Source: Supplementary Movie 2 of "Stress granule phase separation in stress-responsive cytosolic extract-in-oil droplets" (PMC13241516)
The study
The authors enclose translation-competent cytosolic extract from human cells in surfactant-stabilised water-in-oil droplets of roughly cell size, and use them to study stress granule proteins under stress treatments. The droplets contain extract, not living cells.

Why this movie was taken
It is a photobleaching (FRAP) test of the stress granule protein G3BP1. The extract is from U2OS cells lacking G3BP1 and G3BP2 and re-expressing mCherry-G3BP1; the grey signal is mCherry-G3BP1. Four labelled panels: Mock (untreated, top left), dsRNA (activates the stress kinase PKR, top right), PEG (a molecular crowder, bottom left), Silvestrol (an eIF4A inhibitor, bottom right). The yellow circle marks the region bleached with a 561 nm laser (the paper gives 5 s in one place, 1 s in another). Spinning disc confocal, 40x air objective, images every 0.5 s; the printed clock reads 47.0 s in the last frame, and the first frame has no clock. Scale bar 20 µm.

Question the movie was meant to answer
How does the mCherry-G3BP1 signal inside the circle change after bleaching, and does this differ between treatments?

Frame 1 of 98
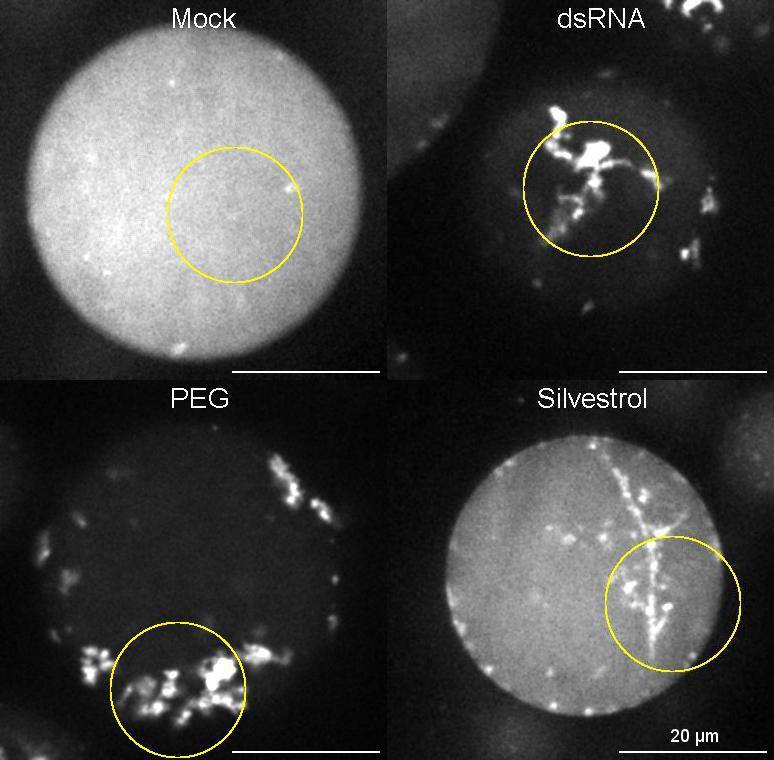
G3BP1 is a dimeric RNA-binding protein that nucleates stress granules. In cells, stalled initiation lets ribosomes run off mRNAs, and G3BP1 bridges the exposed RNA into condensates. Here that machinery works in cytosolic extract sealed in droplets, with no nucleus, membrane or new supply, so condensates must draw on a fixed G3BP1 pool. dsRNA should act through PKR and eIF2α phosphorylation, silvestrol by clamping eIF4A onto RNA, and PEG by crowding, which can drive assembly without a signalling step.

In the Mock droplet, G3BP1 is mostly dispersed, with only a few small foci. In dsRNA and PEG, it is concentrated in branched, knobbly clusters, leaving the surrounding extract dim; PEG clusters lie mainly near the droplet edge. Silvestrol gives an intermediate state: beaded strings and peripheral puncta coexist with a substantial dispersed pool, though display scaling may differ between panels. The clusters have not rounded into single drops, so their parts probably stick without fully fusing, or they hang on a scaffold.

The circled regions still carry signal, so this appears to be before bleaching. Bleaching will destroy fluorescence but should leave the protein, so recovery will report unbleached G3BP1 entering: mainly by diffusion in Mock, and by diffusion plus exchange at binding sites in the condensates.

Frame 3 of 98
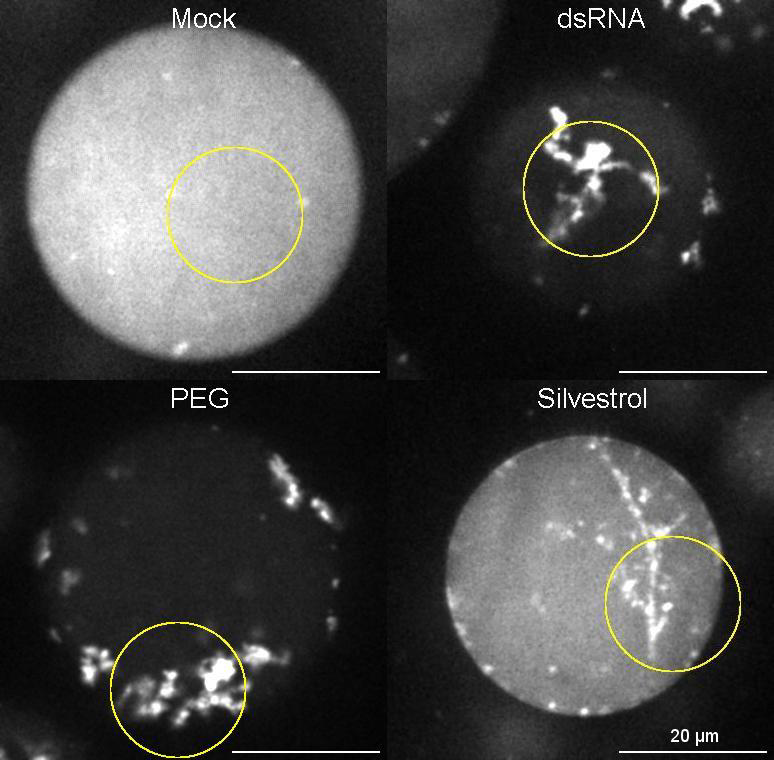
The bleach has not yet happened. mCherry-G3BP1 signal persists inside every circle, so these frames serve as the baseline for recovery.

Over roughly a second, the small G3BP1 foci in Mock wander separately. One near the circle's rim shifts about 3 µm outward and others move in different directions, while the droplet stays put. This is probably Brownian motion, perhaps with local flow, and suggests the extract is fluid enough for small assemblies to travel freely.

The large dsRNA and PEG clusters keep their branches, gaps and knobs, and the Silvestrol string holds its line while some loose puncta beside it shift. Condensed G3BP1 is therefore mechanically linked, or attached to something, on this timescale, although size alone would also slow large clusters. A stable outline does not show that the molecules are fixed: G3BP1 could still swap in and out of binding sites, which only bleaching can test.

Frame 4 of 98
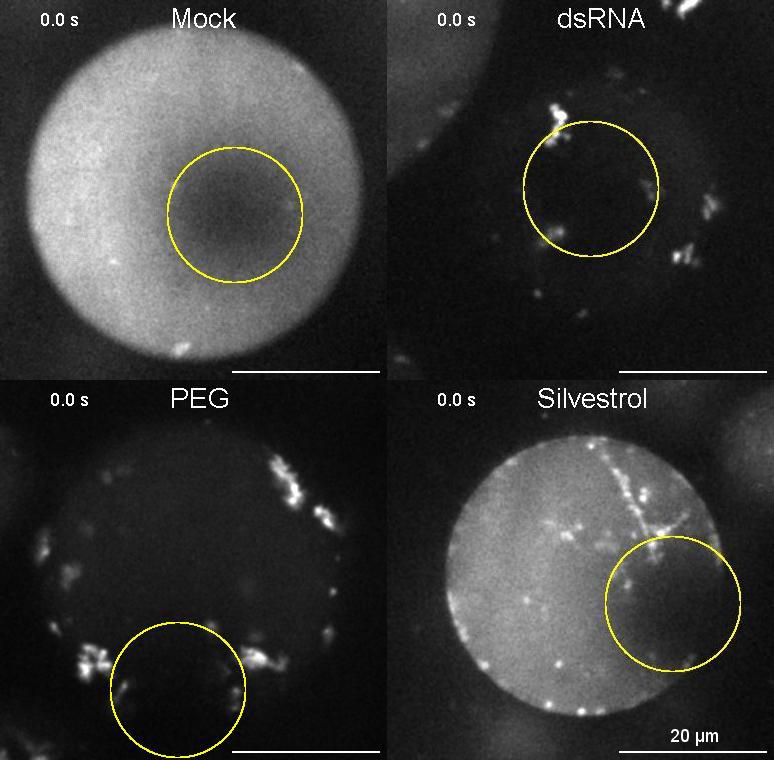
The laser has now destroyed mCherry fluorescence inside the circles, and the shape of each bleached zone already shows how mobile G3BP1 is. In Mock, dispersed G3BP1 leaves a soft shadow, darkest near the circle's centre and fading several micrometres beyond it, and the droplet as a whole has lost about a third of its signal. Free protein probably diffused through the beam during the bleach, so bleached molecules spread out and bright ones moved in.

The dsRNA and PEG condensates are cut close to the circle: branches inside go nearly dark, apart from weak remnants by the rim, while neighbours just outside stay bright. Their G3BP1 therefore did not mix noticeably along the cluster during the bleach. Silvestrol shows both behaviours in one droplet, with the string cut near the rim while the dispersed pool dims beyond it, which argues against stray laser light as the main cause.

The dark condensates are presumably still there, only unseen. Because each droplet is sealed, its bleached G3BP1 cannot be replaced, so even fully mobile protein should recover to below baseline.

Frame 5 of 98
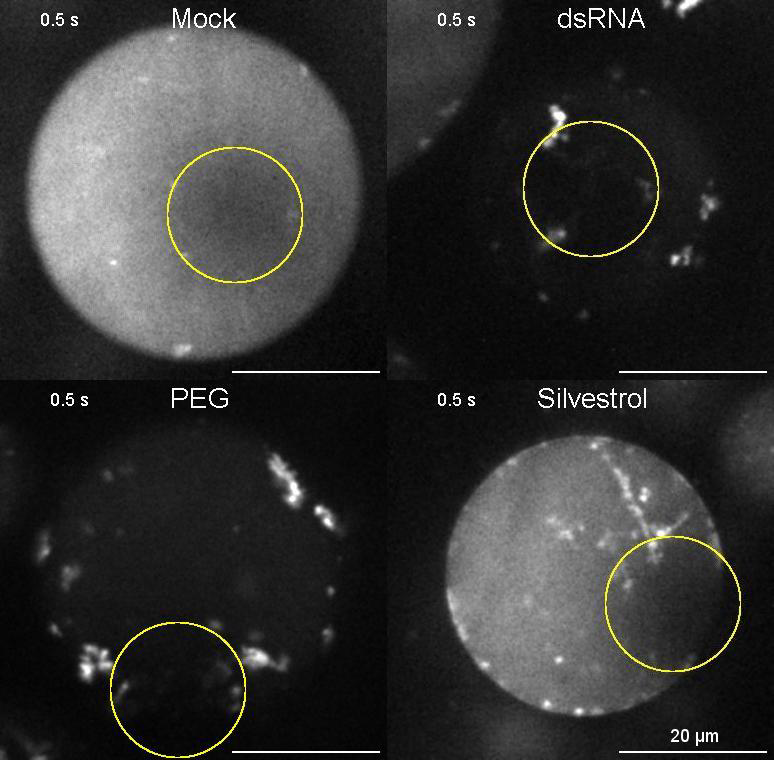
Unbleached G3BP1 is already moving into the Mock circle: within half a second the shadow has become shallower, and its centre is visibly brighter. For a zone about 18 µm wide, that speed fits free diffusion of a dispersed protein, perhaps helped by slow flow. The extract between the circle and the nearer droplet edge stays dimmer than the far side. That narrow strip holds little unbleached protein, and the sealed edge keeps bleached molecules from escaping, so most of the supply must come from the opposite side.

Silvestrol's dispersed pool shows the same geometry, brightening slightly on the circle's inward side and staying darkest toward the droplet edge. Its cut string shows no clear regrowth.

In dsRNA and PEG, the condensates inside the circles remain nearly dark, though very faint branches and puncta may be emerging in both. These could be early exchange from the sparse soluble pool, but they are close to noise, and small pieces drifting into focus would look similar.

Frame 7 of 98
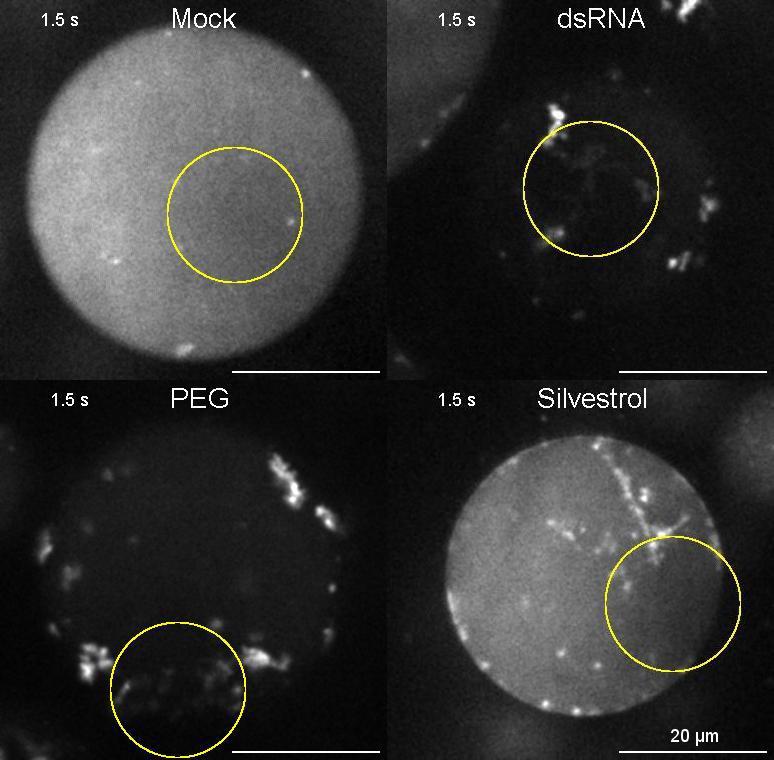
G3BP1 is now visibly returning to the bleached condensates, which supports the hint in the previous note. Over this second in dsRNA, a faint branched network brightens step by step, including near the circle's centre, well away from the bright cluster at the rim. PEG condensates also brighten at many scattered points. Recovery spread through the interior, rather than creeping in from the cut edges, suggests that unbleached G3BP1 arrives through the dim soluble pool and takes up sites as bleached molecules leave. The signal is still far below baseline, and the clusters outside hold their shapes, so a stable framework may coexist with exchanging molecules.

In Mock, the separate dark spot has merged with the dim strip beside it, leaving a steep gradient: the circle is only a little over half as bright as the far side, against about nine tenths before bleaching. Diffusion has blurred an 18 µm zone within a second or so, but needs longer to mix a droplet about 47 µm across. Silvestrol's dispersed pool is refilling too, making the nearby droplet edge easier to see, but it lags on that outer side. Its cut string shows at most a trace of signal.

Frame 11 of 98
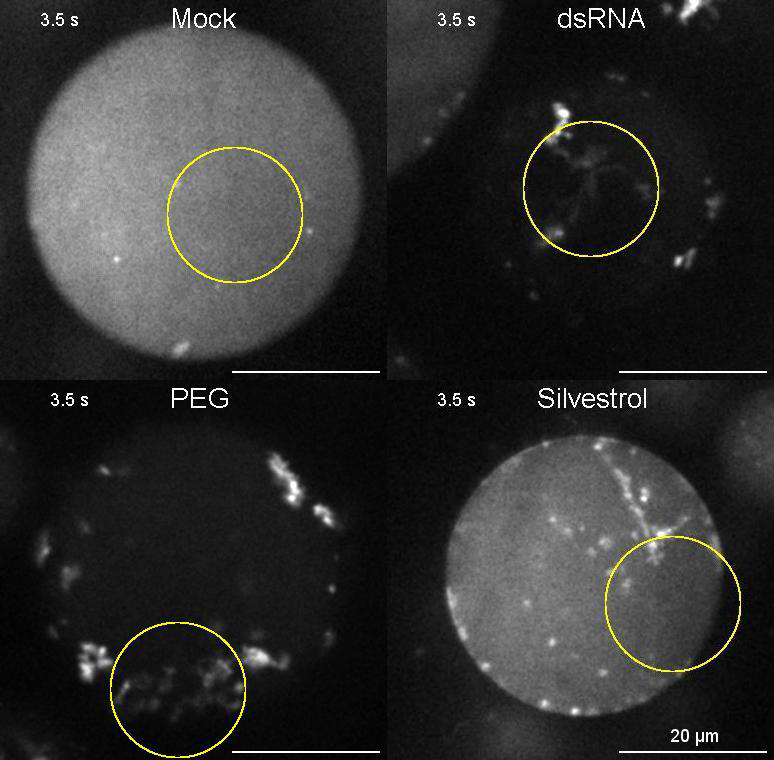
G3BP1 keeps swapping into the bleached condensates while their framework stays put. In dsRNA, the faint network has sharpened over these 2 s into a branched skeleton, its central junction where it first emerged and one arm now traceable toward the bright cluster at the rim. PEG condensates have filled in as knobbly chains across the circle, brightest next to the unbleached cluster on one side; more binding sites or a closer supply there could explain that. Both brighten gradually along existing structures, which fits exchange better than new clusters drifting in, although some small pieces in dsRNA do shift or fade, probably by moving through focus.

In Mock, the circle has caught up with the strip between it and the nearer edge, but is still only about 70% as bright as the far side, which is dimming as bleached and bright molecules mix in a sealed volume. Silvestrol's dispersed pool also evens out. Along its cut string, a thin line has returned together with that pool, too faint to be sure of in one frame but consistent across successive ones. A small part of the string's sites therefore probably exchanges G3BP1 within seconds.

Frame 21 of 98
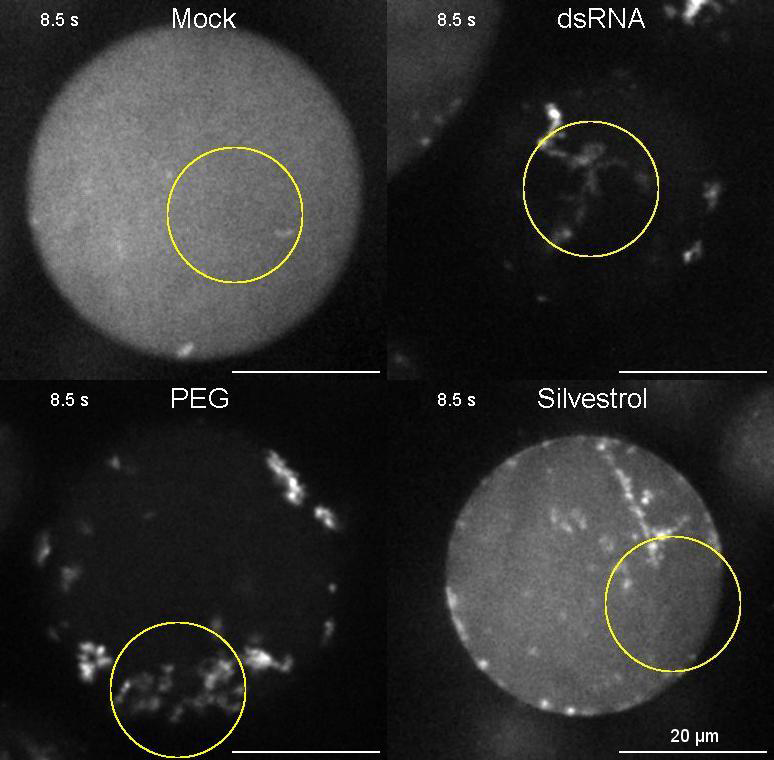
Exchange now sets the pace in the condensates, while diffusion is nearly finished where G3BP1 is dispersed. In Mock, only a shallow gradient remains across the droplet, little more than the one present before bleaching, so bright and bleached molecules are almost mixed. A small focus also wanders from outside the rim into the circle, adding signal by moving whole rather than by swapping molecules.

In dsRNA and PEG, the bleached branches keep brightening over these 5 s, in place and across their length; half of the eventual rise is reached about 5 s after the bleach in dsRNA and 6 to 7 s in PEG, against about 1 s for Mock. The dsRNA skeleton now joins the rim cluster through a continuous arm, and PEG's chains stay brightest beside their unbleached neighbour. The slower climb probably reflects G3BP1 binding and unbinding, a sparse soluble pool, or both. The dsRNA rim cluster shifts slightly and some outer clusters dim, which could mean they are losing bright G3BP1 to exchange, but focus or imaging bleaching could do the same.

Silvestrol's dispersed pool evens out further, but the faint line along its cut string hardly strengthens beyond the bright stub near the rim. Its quickly exchanging sites are probably refilled already, and the rest are not.

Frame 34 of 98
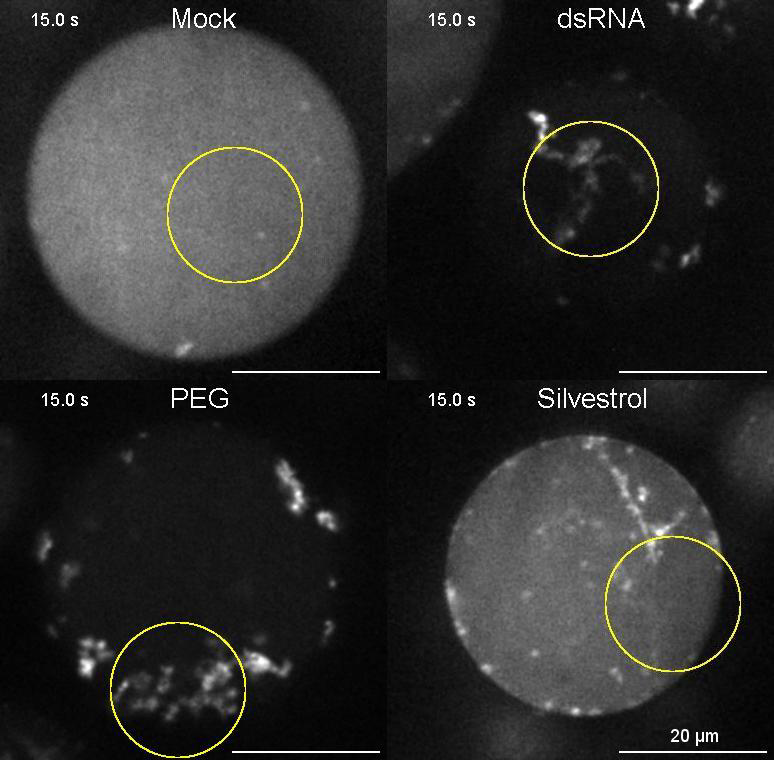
G3BP1 keeps exchanging into the condensates, but over these 6.5 s the gain is gradual and smaller than the first jump. In PEG and dsRNA, the bleached chains brighten modestly in place, and PEG's form a nearly continuous knobbly band, still dimmer than the unbleached neighbours. Slowing is expected as fewer bleached molecules remain to be replaced and the bright supply in the sealed droplet shrinks.

The dsRNA rim cluster swings about 2 µm outward at its free end while its base stays joined to the recovering arm. The network is therefore linked but flexible, not rigid. In PEG, clusters along the upper edge creep the same way around the droplet, probably carried by slow flow, while the bleached ones hold position, so drift cannot explain their recovery.

Mock changes little beyond wandering foci. Silvestrol's dispersed pool is nearly as even as before bleaching, yet the line along its cut string stays faint. Supply is no longer the limit there, so most of the string's G3BP1 probably exchanges slowly or not at all, unless part of it has left focus.

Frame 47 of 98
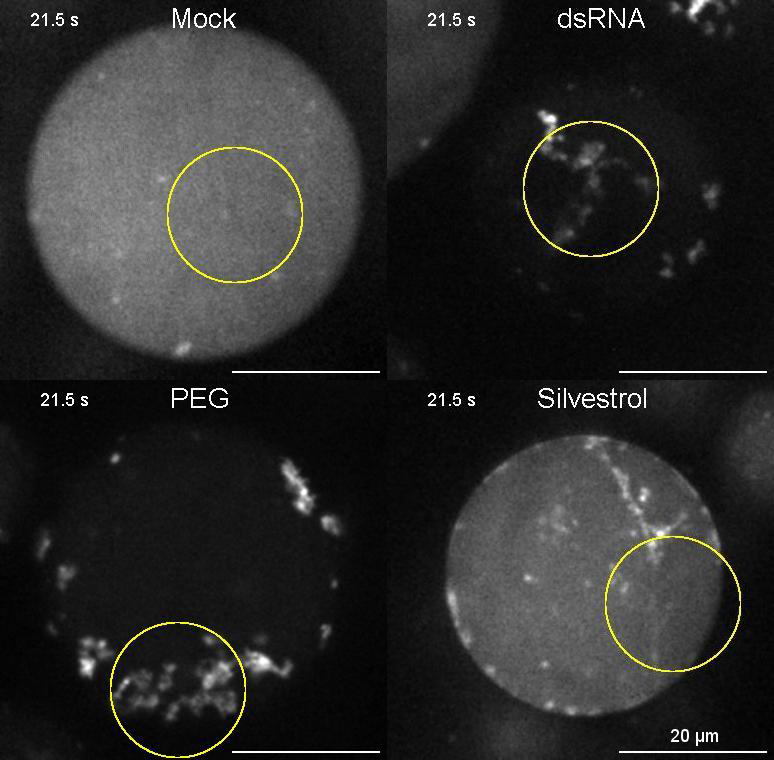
The remaining G3BP1 exchange is now slow: the bleached PEG chains fill in slightly and look more continuous, while the dsRNA skeleton barely brightens, and both stay dimmer than the brightest unbleached clusters. A shrinking supply of bright protein and a more slowly exchanging fraction could each explain this; these frames cannot separate them.

The dsRNA rim cluster reverses its earlier swing, its free end moving back inward by about 1.5 µm as the arm beside it shortens or partly leaves focus. Back-and-forth motion suggests a flexible network jostled by thermal motion or flow, not one steadily contracting or fusing.

In Silvestrol, the faint line along the cut string persists in the same place without strengthening, which again fits a small exchangeable part on a scaffold that is mostly not exchanging. Loose puncta in the droplet interior regroup while the unbleached string holds its line, so only some assemblies are anchored.

Mock is almost mixed; one focus crosses the circle and then fades, probably leaving the focal plane.

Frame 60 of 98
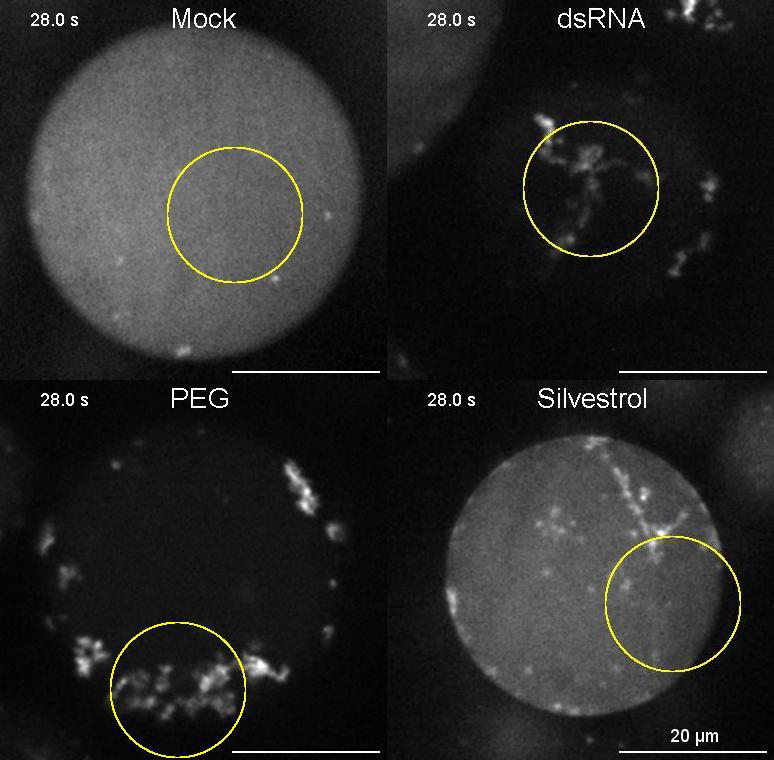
G3BP1 exchange is approaching a plateau in the dsRNA and PEG condensates. Over 6.5 s, PEG's bleached chains brighten only slightly, and the dsRNA skeleton gains nothing clear in the same positions. The dsRNA rim cluster, by contrast, loses brightness within about 2 s. So sudden a drop, with no matching gain in the skeleton, fits tilting out of focus better than a steady loss of bright G3BP1 by exchange.

Movement and molecular exchange remain separate. In dsRNA, the arm beside the rim cluster becomes traceable again, so its earlier apparent shortening was probably mostly tilt out of focus. Two outer dsRNA pieces come to lie as one chain, without rounding up, which would fit sticking without fusion, though they may already have been joined out of focus.

In Mock, a focus travels about 5 µm outward from the circle's rim, while the dispersed protein barely changes. Silvestrol's faint line has not strengthened; the extract nearest the droplet edge is still slightly dim, as it was before bleaching.

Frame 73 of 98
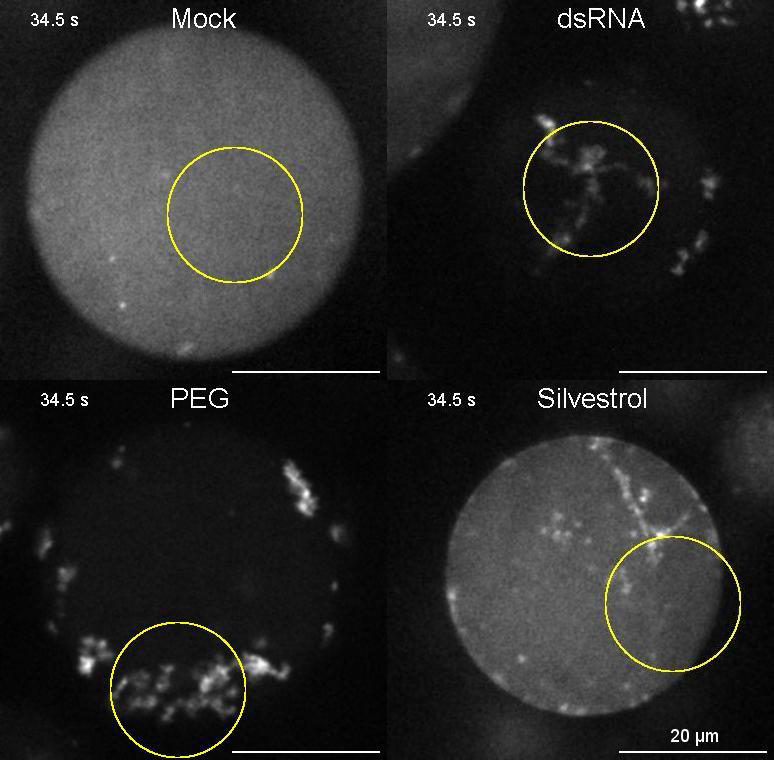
G3BP1 exchange has reached a near-plateau in the dsRNA and PEG condensates: over 6.5 s, neither the bleached dsRNA skeleton nor the PEG chains brighten clearly, and both stay dimmer than the brightest unbleached clusters. Replacement may still be under way, because once bleached and bright molecules are nearly mixed, swapping them no longer changes the signal. The remaining deficit could therefore be the sealed droplet's lost fluorescence, a slowly exchanging fraction, or both.

The frameworks persist but flex locally. In PEG, the unbleached cluster beside the circle changes shape and brightens at its lower end, probably by turning or moving through focus, while the bleached chains keep their pattern. In dsRNA, the outer chain shows a gap again, so the earlier alignment is weak evidence for sticking; a dim or out-of-focus link could still join the pieces.

Mock's dispersed G3BP1 is steady, apart from a slow dimming shared by unbleached droplets and therefore due mainly to imaging, while foci wander or fade. In Silvestrol, the string outside the circle holds its line, and inside it remains the same faint line.

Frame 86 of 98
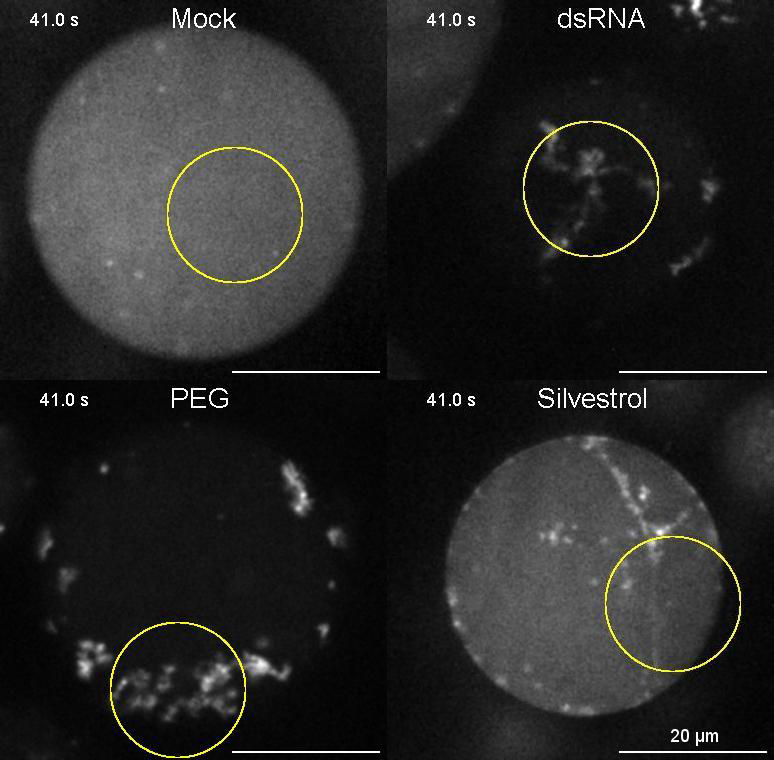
G3BP1 in the bleached dsRNA and PEG condensates stays at its plateau. The main change is in the dsRNA rim cluster, whose free end shortens and fades until it is about as bright as the bleached skeleton. Even brightness is what complete mixing of bright and bleached G3BP1 would give, but the cluster fades over only a few seconds while its outline shrinks and the skeleton does not gain, so tilting out of focus probably contributes most.

The outer dsRNA pieces close their gap again, so they were probably linked all along and are tilting through focus. In PEG, the cluster beside the circle loses its earlier brightening, which fits turning back and forth, and the bleached chains hold position.

In Silvestrol, the thin line from the cut stub through the circle keeps its place and strength. It appears along much of its length, as expected if G3BP1 rebinds an existing scaffold from the refilled dispersed pool instead of growing from the stub. It stays far dimmer than the unbleached string, so exchange here is less complete than in dsRNA or PEG, although the bright dispersed pool also hides weak recovery. Mock's dispersed G3BP1 is steady, with wandering foci.

